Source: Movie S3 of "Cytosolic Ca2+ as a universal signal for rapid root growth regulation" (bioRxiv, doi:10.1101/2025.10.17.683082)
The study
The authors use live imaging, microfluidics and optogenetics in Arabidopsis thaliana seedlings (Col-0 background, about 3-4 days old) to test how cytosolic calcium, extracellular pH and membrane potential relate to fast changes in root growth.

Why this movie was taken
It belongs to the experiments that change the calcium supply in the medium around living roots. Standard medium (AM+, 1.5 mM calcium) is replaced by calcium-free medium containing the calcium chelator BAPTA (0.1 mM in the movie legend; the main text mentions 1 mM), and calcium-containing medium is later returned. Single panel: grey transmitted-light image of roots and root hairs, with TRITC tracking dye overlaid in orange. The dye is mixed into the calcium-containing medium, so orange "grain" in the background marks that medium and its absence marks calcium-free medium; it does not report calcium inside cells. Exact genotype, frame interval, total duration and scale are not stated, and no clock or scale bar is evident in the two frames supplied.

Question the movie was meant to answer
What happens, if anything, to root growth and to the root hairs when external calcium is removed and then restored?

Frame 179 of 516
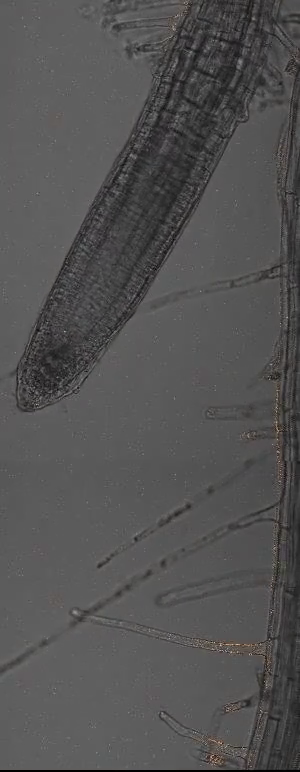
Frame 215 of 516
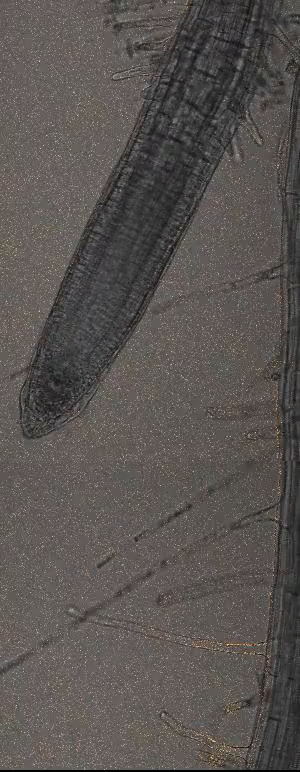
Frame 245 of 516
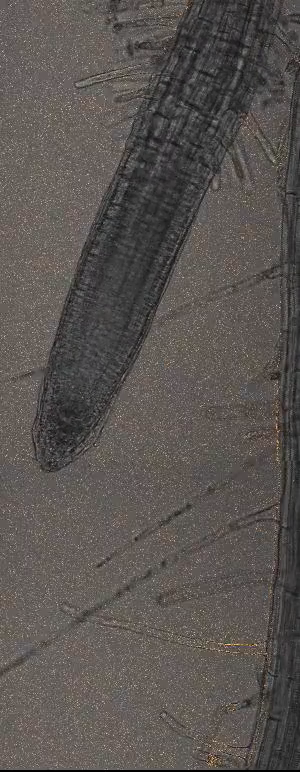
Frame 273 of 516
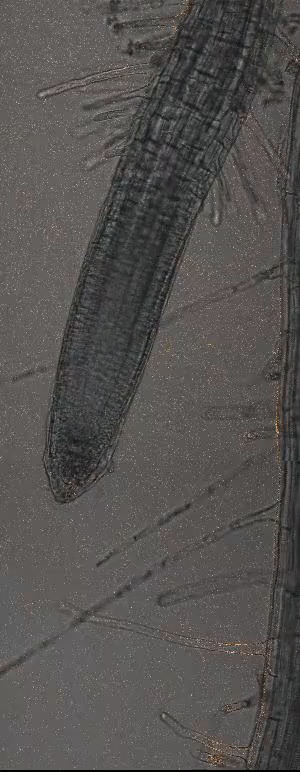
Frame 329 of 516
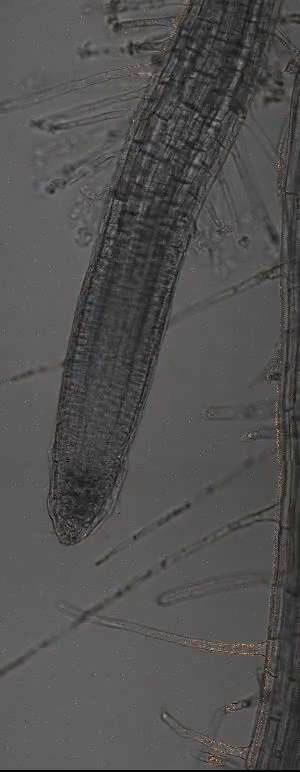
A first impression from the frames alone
Root elongation drops promptly at the second and third calcium returns, with a less certain drop at the first. Seen: tip steps shorten as dye refills the chamber around 341-353 and 497-515. The hair-bearing tissue stays in place, so the change lies in elongating cells. The notes report the same at 181-193, but there the slowing may have begun earlier. Known: calcium influx and surface alkalinization accompany rapid growth inhibition in roots. Inference: a resupply-triggered influx with apoplastic alkalinization, or quick re-crosslinking of wall pectin. Tip contact with a neighbouring hair complicates the last event.

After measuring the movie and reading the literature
Root growth slows when calcium returns
In this one root, growth fell by more than half as calcium-containing medium came back on the second and third occasions, as the authors report; a similar fall at the first occasion came before the medium was visible at the root, and growth then sped up while the calcium medium filled the chamber.

The control that would settle the cause, a dye-only exchange, is not in this movie, and neither is a calcium or pH reporter. What can be seen, in one root, is that elongation drops as calcium medium returns at 2 of 3 returns. A third drop, at the first return, came before visible dye.

I tracked the tip through all 516 frames and timed dye arrival in four regions. At the second return dye appears at frame 341 and growth breaks at 342 [341-343], from 0.65 to 0.27 px/frame. At the third, dye appears at 496-497 and growth breaks at 495 [493-496], from 0.51 to 0.18. Mature tissue stays still, the slowing covers the growing zone, and added dye noise hardly biases tracking. The third drop may be deepened by contact with hairs, which the tip overlapped by about frame 475.

At the first return the break is at 180, while dye is visible from 184 at the bottom of the field and 188-200 beside the root. The first reader was right to be less certain. Either growth responds to calcium below the displayed dye threshold, as the early growth fall in Fig. 2D would allow, or the dip has another cause. A similar dip at 161 has no exchange. Over 20 frames all three drops exceed the background along the root axis, but only the second does in vertical motion alone. Clear acceleration follows only 1 of 3 removals.

The mechanism is untested here. The paper's GCaMP traces in other roots favour calcium influx, and its light-opened channel also slows growth. Rapid pectate cross-linking remains open, with precedents in Chara and maize.

The effect is in the source paper: the Movie S3 legend states it and Fig. 2D plots it. What I did not find described is how unequal the cycles are. After the first return, 5 of 8 ten-frame blocks ran at 0.88-1.14 of the calcium-free speed although dye was near maximum; after the second, 0 of 7 did. In Fig. 2D growth stays low throughout calcium. This may reflect slow against abrupt return, depletion history, bending or a changed frame interval. It is a lead from one root. Movies S1 and S2 are auxin experiments and cannot test it.

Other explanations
(1) Wall pectate re-crosslinking, alone or with influx (~25-30%). For: immediate, whole-zone; Chara and maize precedents reviewed in PMC4914548. Against: recovery of growth in calcium phase 2 is not expected of a purely passive bond (inference). Needs a calcium reporter and channel mutants; cannot be run.
(2) Flow switch, pH, osmolarity or dye (~15%; ~25% for return 1). For: break 1 precedes visible dye and break 3 is at or just before it; no dye-only exchange. Against: mature tissue does not move; the abrupt removal at 415 gives no drop (0.34 to 0.55). Needs dye-only exchange; cannot be run.
(3) Hair contact as sole cause of drop 3 (~20%). For: tip overlaps hairs from ~475, and speed was already declining. Against: break at 493-496 coincides with dye.
(4) Spontaneous fluctuation for drop 1 (~20%). For: similar dip at 161 without an exchange; vertical-only test not beyond null.
(5) Tracking, dye-noise, sliding or splice artefact (<3%): checks.
(6) Changed frame interval (~3% for the drops; more plausible for differences between cycles).

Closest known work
Nearest: the source preprint, 10.1101/2025.10.17.683082 (opened), Fig. 2D: same manipulation, same inhibition, but sustained through the calcium phase.
PMC4914548, Boyer 2016 (passages opened): EGTA and calcium resupply in Chara, and in auxin-inhibited maize roots, where calcium restored inhibition (Hasenstein and Evans 1986, not opened). Same direction; other species, and auxin in maize.
PMC10414970, Serre 2023 (passages opened): AUX1-AFB1-CNGC14 and surface pH; auxin, not calcium resupply.
PMC10264606 (passages opened): review of fast root growth inhibition.
PMC9871814 (not opened): RootChip calcium imaging under osmotic stress.
Left as new: only the unequal cycles in one root.

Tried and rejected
My earlier reading that all three drops are equally dye-locked was rejected: region-by-region dye onset puts visible dye after the first break. The first reader's caution about return 1 was right. First root-axis estimate failed at ~120-180; with hand-checked angles the breaks stayed at 180, 342 and 495. The 12-frame null does not separate the returns from the dip at 161; the 20-frame axis test does, the vertical-only test does so for return 2 alone. Dye-noise tracking bias tested and negligible. Drift, sliding and repeated frames rejected. A first orange-pixel threshold was too high to see the slow first return and was replaced. Literature searches found no report of the unequal cycles; weak evidence, since they match titles and abstracts.

